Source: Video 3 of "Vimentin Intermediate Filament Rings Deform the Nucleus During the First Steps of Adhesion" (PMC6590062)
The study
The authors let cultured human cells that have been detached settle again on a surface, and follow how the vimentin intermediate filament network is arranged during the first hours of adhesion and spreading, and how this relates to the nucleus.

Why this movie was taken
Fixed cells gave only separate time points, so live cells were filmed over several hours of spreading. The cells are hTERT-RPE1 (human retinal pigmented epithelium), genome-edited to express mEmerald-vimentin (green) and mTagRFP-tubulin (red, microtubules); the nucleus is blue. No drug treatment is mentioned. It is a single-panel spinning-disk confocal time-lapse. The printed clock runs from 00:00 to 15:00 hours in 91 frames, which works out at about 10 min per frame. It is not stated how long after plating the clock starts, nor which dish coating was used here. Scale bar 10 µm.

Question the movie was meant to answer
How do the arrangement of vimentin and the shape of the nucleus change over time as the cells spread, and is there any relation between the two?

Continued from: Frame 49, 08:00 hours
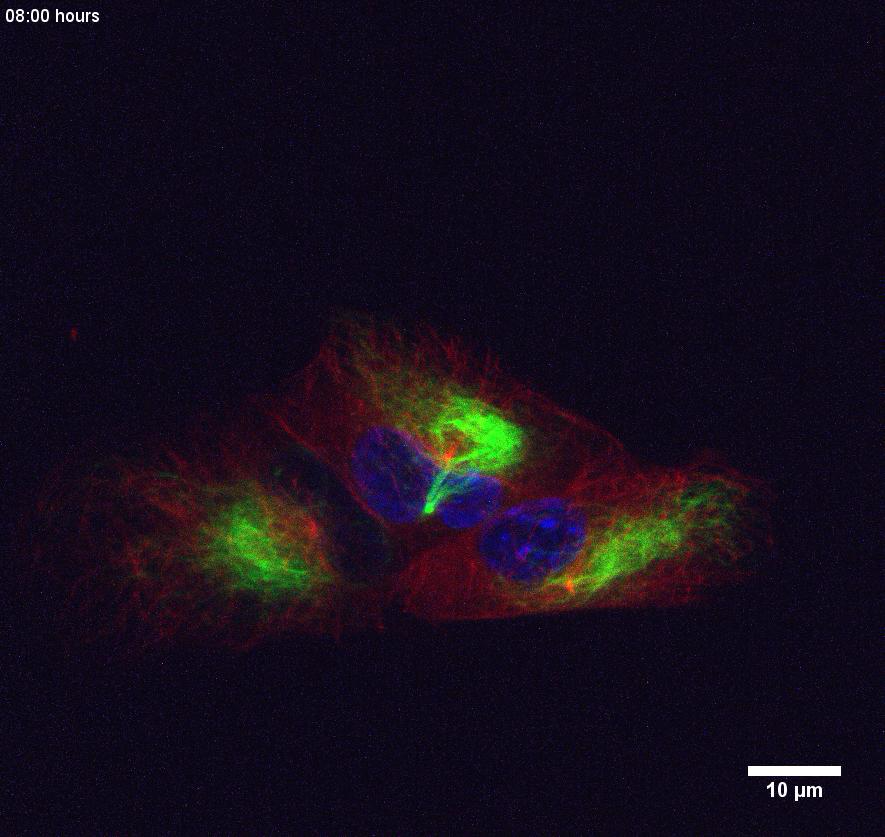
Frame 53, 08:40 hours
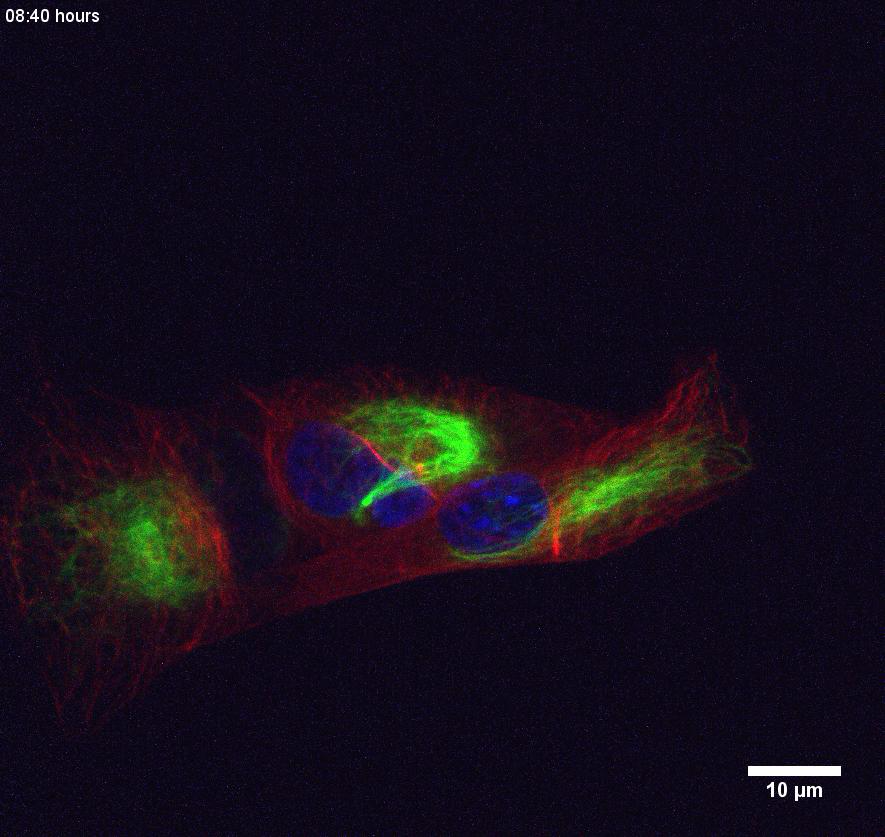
The chain stretches as its end cells pull in opposite directions. The leftward cell travels fastest: its centrosome moves about 10 µm and its dim nucleus follows, while vimentin loosens into a mesh behind a microtubule-rich front. The other nuclei shift 5–7 µm the same way, probably pulled through contacts; a stationary speck argues against stage drift.

The opposite cell extends its rear beneath the middle cell while its front narrows, drawing vimentin into parallel bundles. Thin strands now cradle its smooth, oval nucleus without a cleft. From 08:20 its tubulin focus lengthens into a rod, perhaps a primary cilium or a tight microtubule bundle.

The middle cell withdraws its corner after 08:20, and vimentin curls back around the centrosome. The wedge's tip stays in the cleft, about 7 µm from the nuclear end, while its shaft tilts over the smaller lobe, which narrows there; the lobes themselves rotate little. The tip therefore looks like the steadier attachment. A microtubule bundle also lines the larger lobe from 08:10, so vimentin may not be the only filament shaping this nucleus.

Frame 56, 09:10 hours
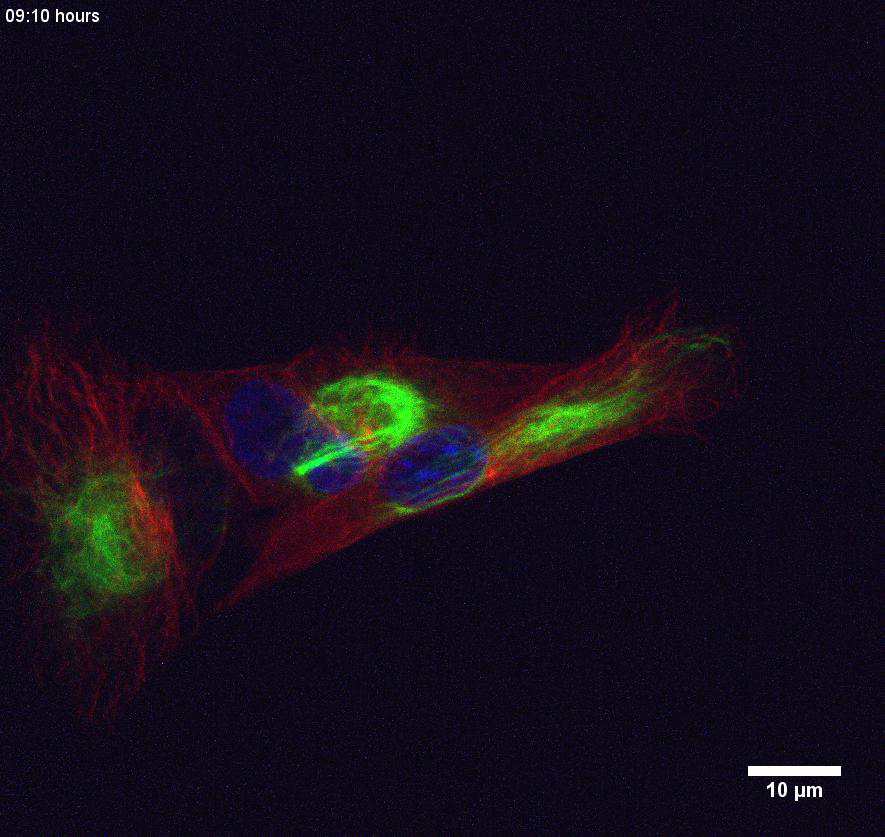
The chain keeps moving toward its leftward leader, and the followers now partly let go of it. The middle and right-hand nuclei travel about 8 µm while the right-hand tip swings sideways with little net retreat; such unequal motion fits cell traction better than drift. The leader spreads along its front, with microtubules splaying to both sides and its vimentin mesh drawn closer. A gap opens below, where the right-hand cell's tail separates from it by 09:10.

As the right-hand cell narrows, vimentin forms parallel strands across its nucleus, aligned with the cell axis. That nucleus stays smooth and oval, so crossing strands alone do not produce a cleft. Its tubulin rod shortens to a focus by 09:00, which makes a stable cilium less likely, though one could have tilted out of the section.

In the middle cell, vimentin curls into a fuller ring around the centrosome. The wedge begins to shift along the nucleus: its tip creeps from about 7 to 6 µm from the nuclear end, and by 09:10 it has split into two close arms across the smaller lobe, as an encircling loop would look when it tilts. Nuclear signal is continuous beside it, as expected of one nucleus pinched there.

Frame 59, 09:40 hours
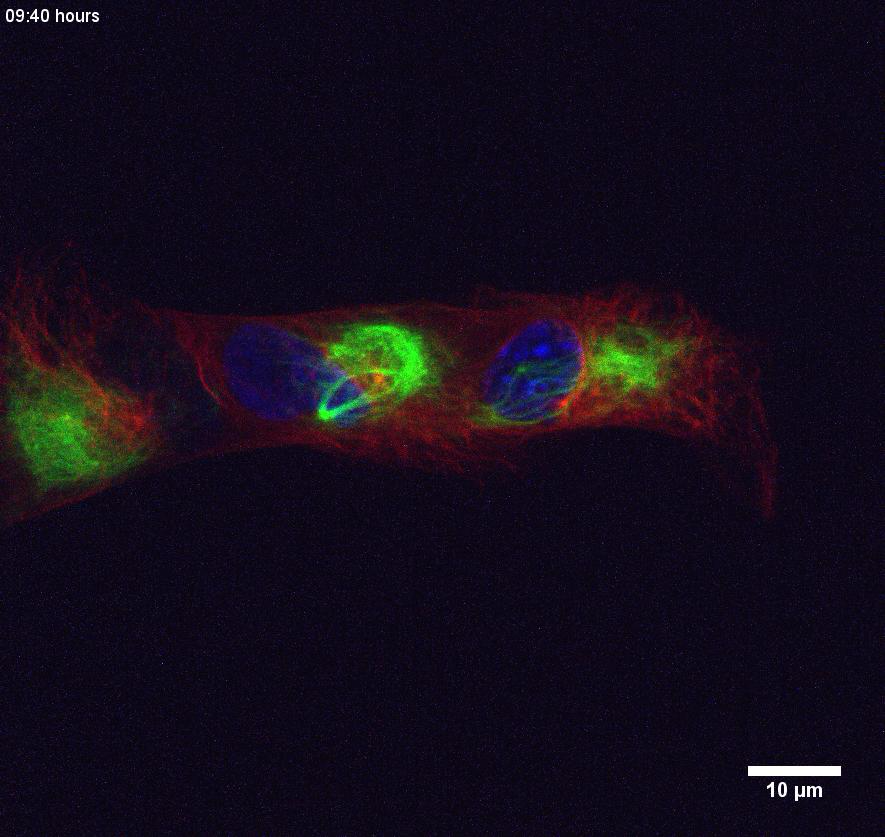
The chain pulls straight, then the right-hand cell reverses its pull from tail to front. By 09:20 the leader and both followers' nuclei have shifted 5–10 µm the same way while the right-hand tip barely moves, so tension probably swings the chain about that attachment. The gap beneath it closes. The right-hand nucleus then moves away from the middle cell, fastest after 09:30. The tip broadens into a microtubule-rich front, and its vimentin bundles shorten into a compact mesh. The nucleus turns or reshapes across the cell axis, and its overlying strands lose their parallel order, consistent with reduced axial tension.

In the middle cell, the vimentin bundle slides along the nucleus. From 09:20 it opens into a V whose two arms run from a bright apex around the smaller lobe, most simply one loop encircling that lobe and seen obliquely. Its apex moves from about 6 to 4.5 µm from the nuclear end. The cleft is deepest at 09:20, about 2.7 µm, then shallows to about 1.6 µm by 09:40 while the lobe inside the loop stays narrow, about 5.5 µm wide. The loop thus appears to grip the lobe, and the fold behind it begins to open as it moves on.

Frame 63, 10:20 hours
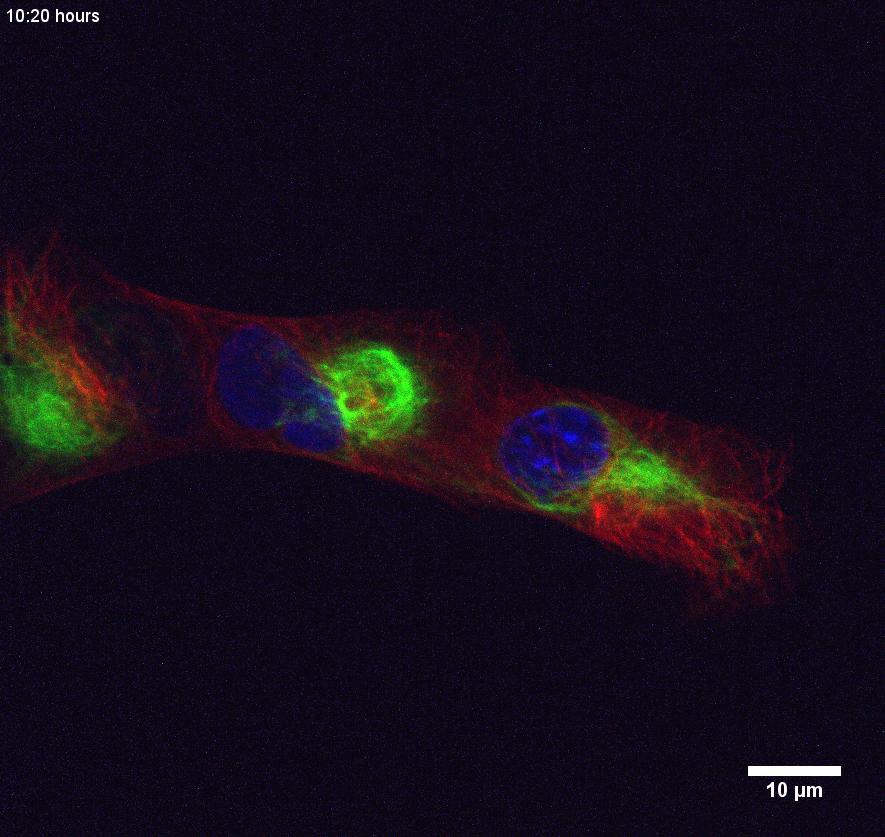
The right-hand cell turns its front and drags its body after it. A hooked, microtubule-rich tip sweeps sideways until 10:10, then broadens. The nucleus travels about 8–9 µm the same way, faster than the middle cell's centrosome, which moves only about 2–3 µm. Vimentin stays compact behind the front until about 10:10, then elongates and sends thin strands toward the tip, lagging the microtubules again. Strands crossing the nucleus give way to an arc cradling its lower border as it becomes rounder, consistent with reduced axial tension, though a focus shift could hide overlying filaments.

In the middle cell, the vimentin loop slips off the end of the nucleus. Its apex is about 2.5 µm from the nuclear end at 09:50 and has reached that end, beside the centrosomal ring, by 10:00. The freed lobe swells: its width 4 µm from the end grows from about 5.7 to 7.3 µm by 09:50. The deep cleft collapses to a notch only about 1 µm deep, while nuclear length stays near 17 µm. Release of the loop and opening of the fold coincide within ten to twenty minutes, which suggests the loop had been constraining the nucleus. The shallow notch that outlasts it, with only faint strands, implies some deformation relaxes slowly or is held by something else.

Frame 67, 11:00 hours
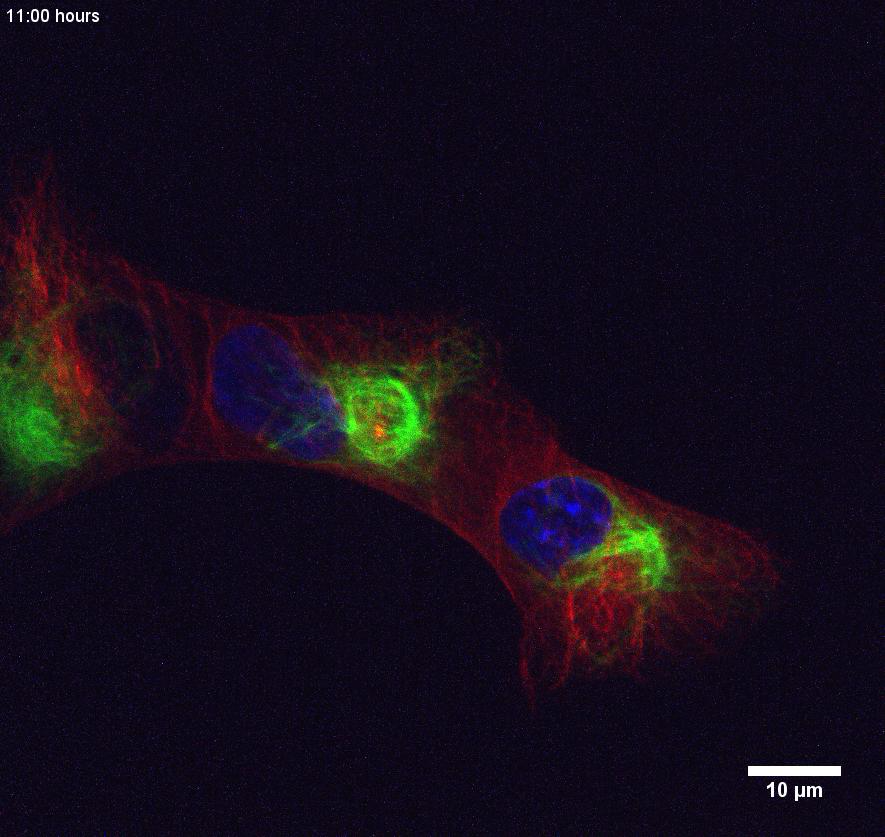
The right-hand cell turns its traction across the chain, bending the chain into an arc. Its nucleus moves about 8 µm toward the newly spreading side, while the middle cell's nucleus barely shifts, so the bridge between them is pulled taut along a concave free edge. A broad, microtubule-rich lamella replaces the single tip. Vimentin abandons its stream toward that tip and folds into a crescent between nucleus and centrosome, with only thin strands entering the new lobe late. The nucleus keeps its proportions but gains a blunt corner beside these bundles, suggesting local shaping by vimentin or by the lamella's pull.

In the middle cell, vimentin tightens into a rounder ring around the centrosome and, from about 10:50, follows microtubules into the upper corner.

Thinner strands also cross the smaller lobe again from 10:30 and meet the residual notch at its lower border, where vimentin is strongest at 10:40. The notch stays about 1 µm deep while they lie there. The old fold may simply be a place where strands lodge, or these strands may be what still holds it; they do not rebuild the deep cleft that the thick loop occupied.

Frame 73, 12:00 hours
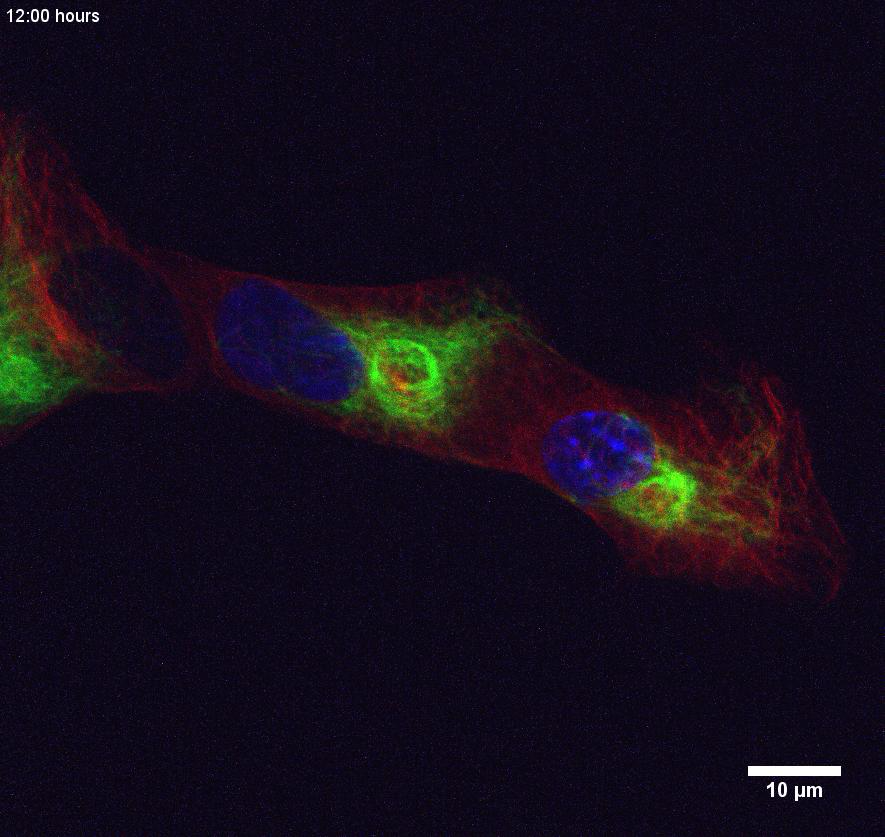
The middle cell's nucleus loses the last of its fold. The thin strands that met the notch shift along the smaller lobe and gather at its end around 11:30–11:40, repeating on a smaller scale the earlier slide of the thick loop. Over the same time the notch shallows from about 0.9 to 0.5 µm, and by 12:00 the nucleus is a smooth, elongated oval. A second loss of vimentin together with a second loss of indentation supports vimentin helping to hold the fold. The chain also straightens, but the nucleus hardly lengthens, staying near 17.5 µm, so axial stretching of the nucleus does not explain the change well; slow relaxation or further flattening could. The vimentin ring beside it persists around the centrosome, so a ring there does not keep the nucleus folded.

The right-hand cell probably drives the straightening. It gives up its lower lobe and sweeps a microtubule-rich front outward, advancing about 7 µm; its nucleus follows mainly after 11:40. Its vimentin crescent closes into a ring around the centrosome by about 11:30, then sends bundles into the new front by 12:00. Strands still cross its nucleus, which stays oval and uncleft, showing again that crossing filaments need not indent it.

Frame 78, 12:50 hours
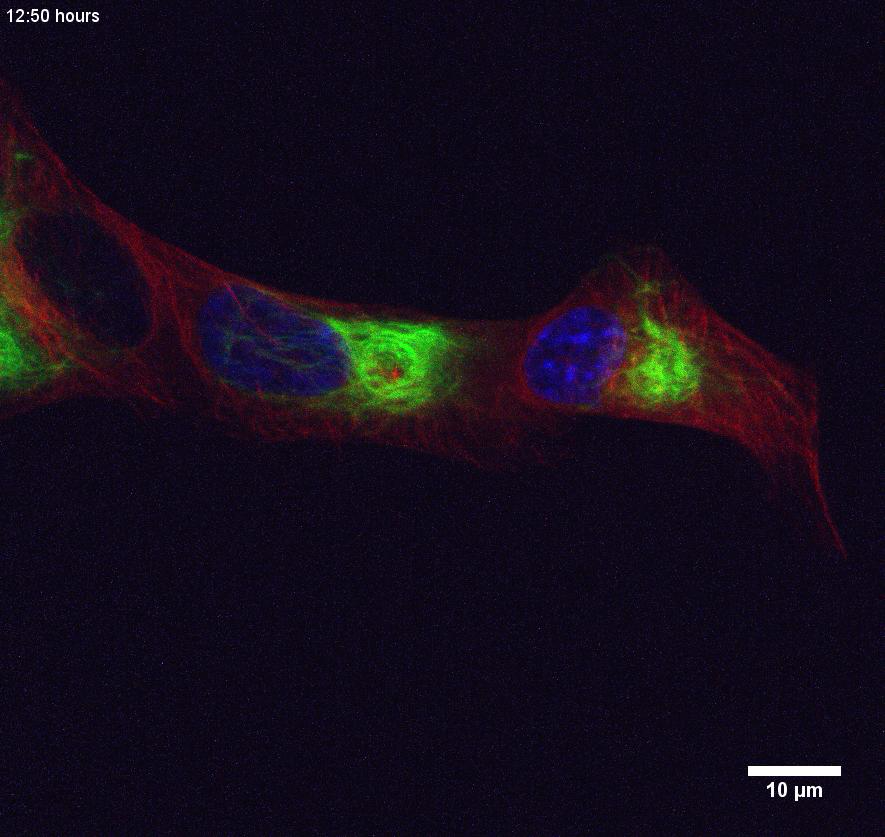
The right-hand cell abruptly trades one adhesion side for another. Its lower lobe thins, then pulls in by roughly 10 µm at 12:30–12:40, probably as adhesions fail under contraction. An opposite corner has already filled with microtubules, and the nucleus moves about 10 µm that way, fastest during the recoil. By 12:50 a narrow, microtubule-containing process extends from the outer tip. Vimentin's ring opens from 12:20 as its front bundles fold back; one long strand follows the new corner, and the network then compacts into a mesh with a spur. The nucleus loses its crossing strands and flattens, with a slight notch, where it faces this mesh and nearby microtubules, so either could press on it.

In the middle cell, vimentin leaves the upper corner by 12:20 and the ring thickens into a whorl, while microtubules enter a new lower flank almost without vimentin. Strands again cross its nucleus, now mostly lengthwise, yet its outline stays smooth. The earlier fold therefore probably needed a bundle looped around the nucleus, not just vimentin lying over it.

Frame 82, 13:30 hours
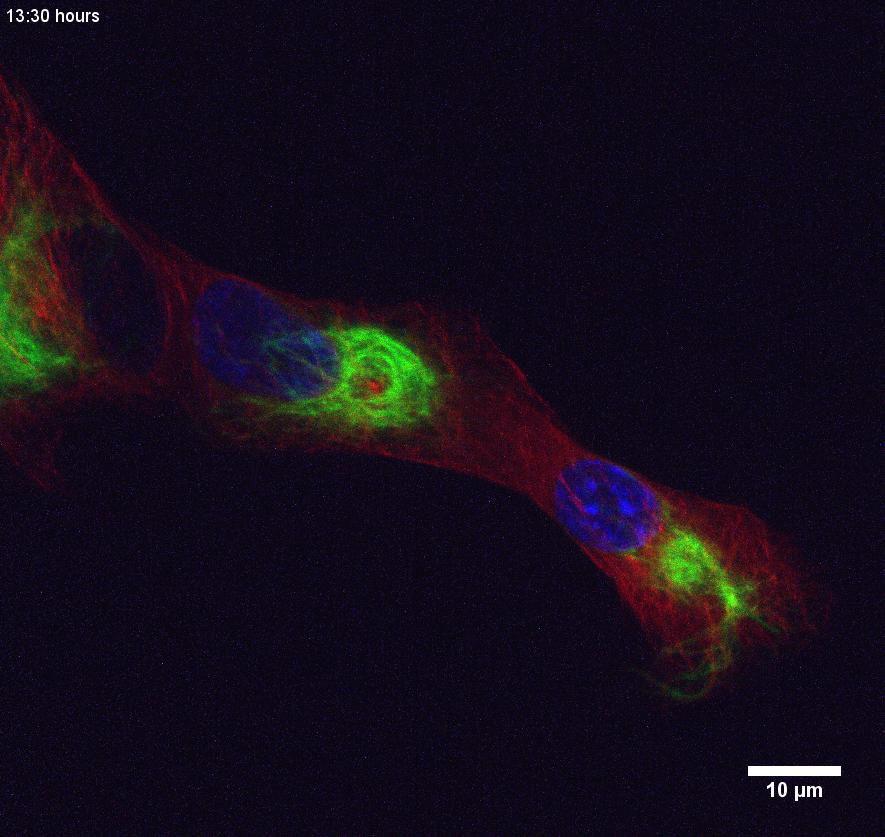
The right-hand cell converts its thin process into a broad leading edge and pulls its body after it. Microtubules fill the process by 13:00, the old upper corner collapses by 13:10, and the nucleus travels about 16 µm, accelerating from roughly 2 to 7 µm per 10 min. Traction probably outgrows the remaining rear anchorage, stretching the connection to the middle cell. A thin vimentin strand enters early, thickens into a bundle along the cell axis, then branches by 13:30 and curls close to the lower margin, so vimentin can reach the edge once a front is established. As its nucleus-facing mesh narrows, the nucleus loses its flat, notched side and becomes a smooth oval, consistent with relief of local pressure.

In the middle cell, the whorl rounds around the centrosome. From 13:20, fine strands concentrate over the nearby nuclear end, but the nucleus keeps its smooth outline and its width there. A loose basket of thin filaments over one end is thus not enough to pinch the nucleus as the thick loop appeared to do.

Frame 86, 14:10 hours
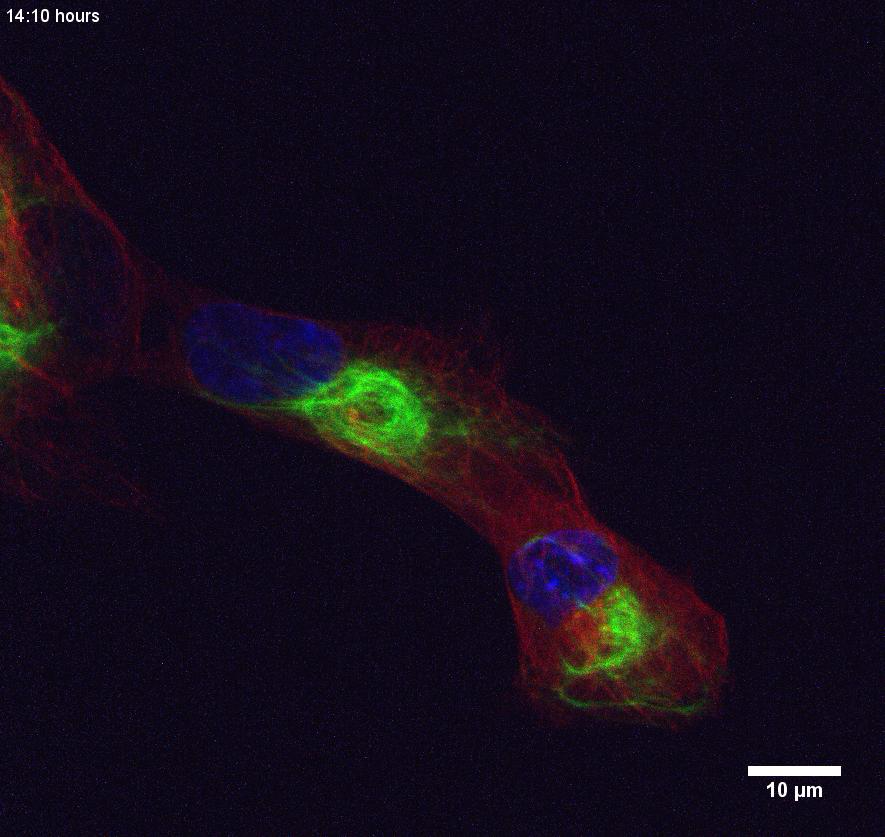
The right-hand cell turns its front again. Its outer tip, entered by a vimentin strand at 13:40, pulls in by about 6 µm by 13:50 and retreats further after 14:00, so vimentin there did not secure it. The nucleus moves about 8 µm toward the lower side, where an older vimentin strand becomes a margin-hugging arc. The mesh opens into a crescent around a tubulin-rich centrosomal area, and the nucleus develops a corner beside it, flattening where they face each other. Either cytoskeleton could press there.

In the middle cell, strands over the near nuclear end thin mainly after 13:50 and gather along its lower border. The nuclear outline hardly changes as they leave, so these fine strands were not visibly constraining it. The spacing to the right-hand nucleus barely changes, but the leader pulls away as their contact thins. The ring persists, with fine vimentin strands entering the microtubule-rich flank from 14:00.

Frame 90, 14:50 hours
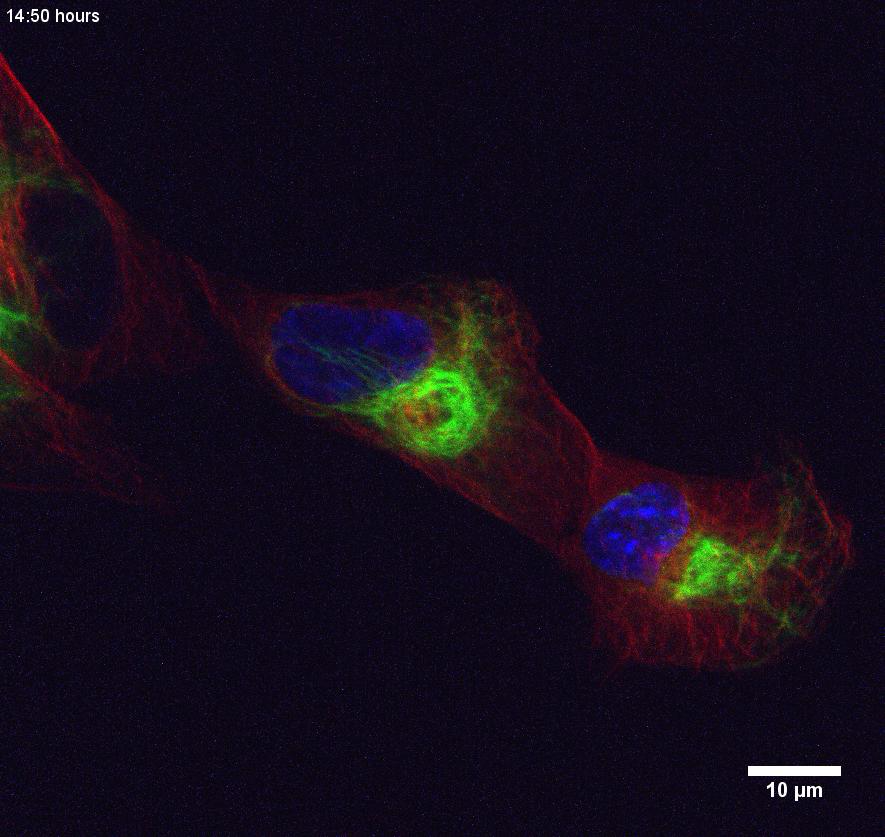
The followers now pull away from the leader, whose nucleus barely shifts while the middle and right-hand nuclei each travel about 9 µm away from it. The middle cell's rear narrows to a thin attachment, probably under traction from the right-hand cell. That cell reverses its downward turn, extending a microtubule-rich front outward from 14:20, and its nucleus follows fastest after 14:40. Its marginal vimentin arc disappears by 14:20. New strands enter the front by 14:30, run along its edge by 14:40, then branch, so vimentin can follow a front within tens of minutes. Strands over its nucleus fade, but the nuclear corner remains beside the tubulin-rich centrosomal area, which lies between nucleus and vimentin, making microtubules or the centrosome a likelier local shaper.

The middle cell spreads a new upper lobe that vimentin enters from about 14:30, while the ring persists. Lengthwise strands reappear across its nucleus, with at most a faint groove and no deep cleft, so their presence alone still does not refold it.

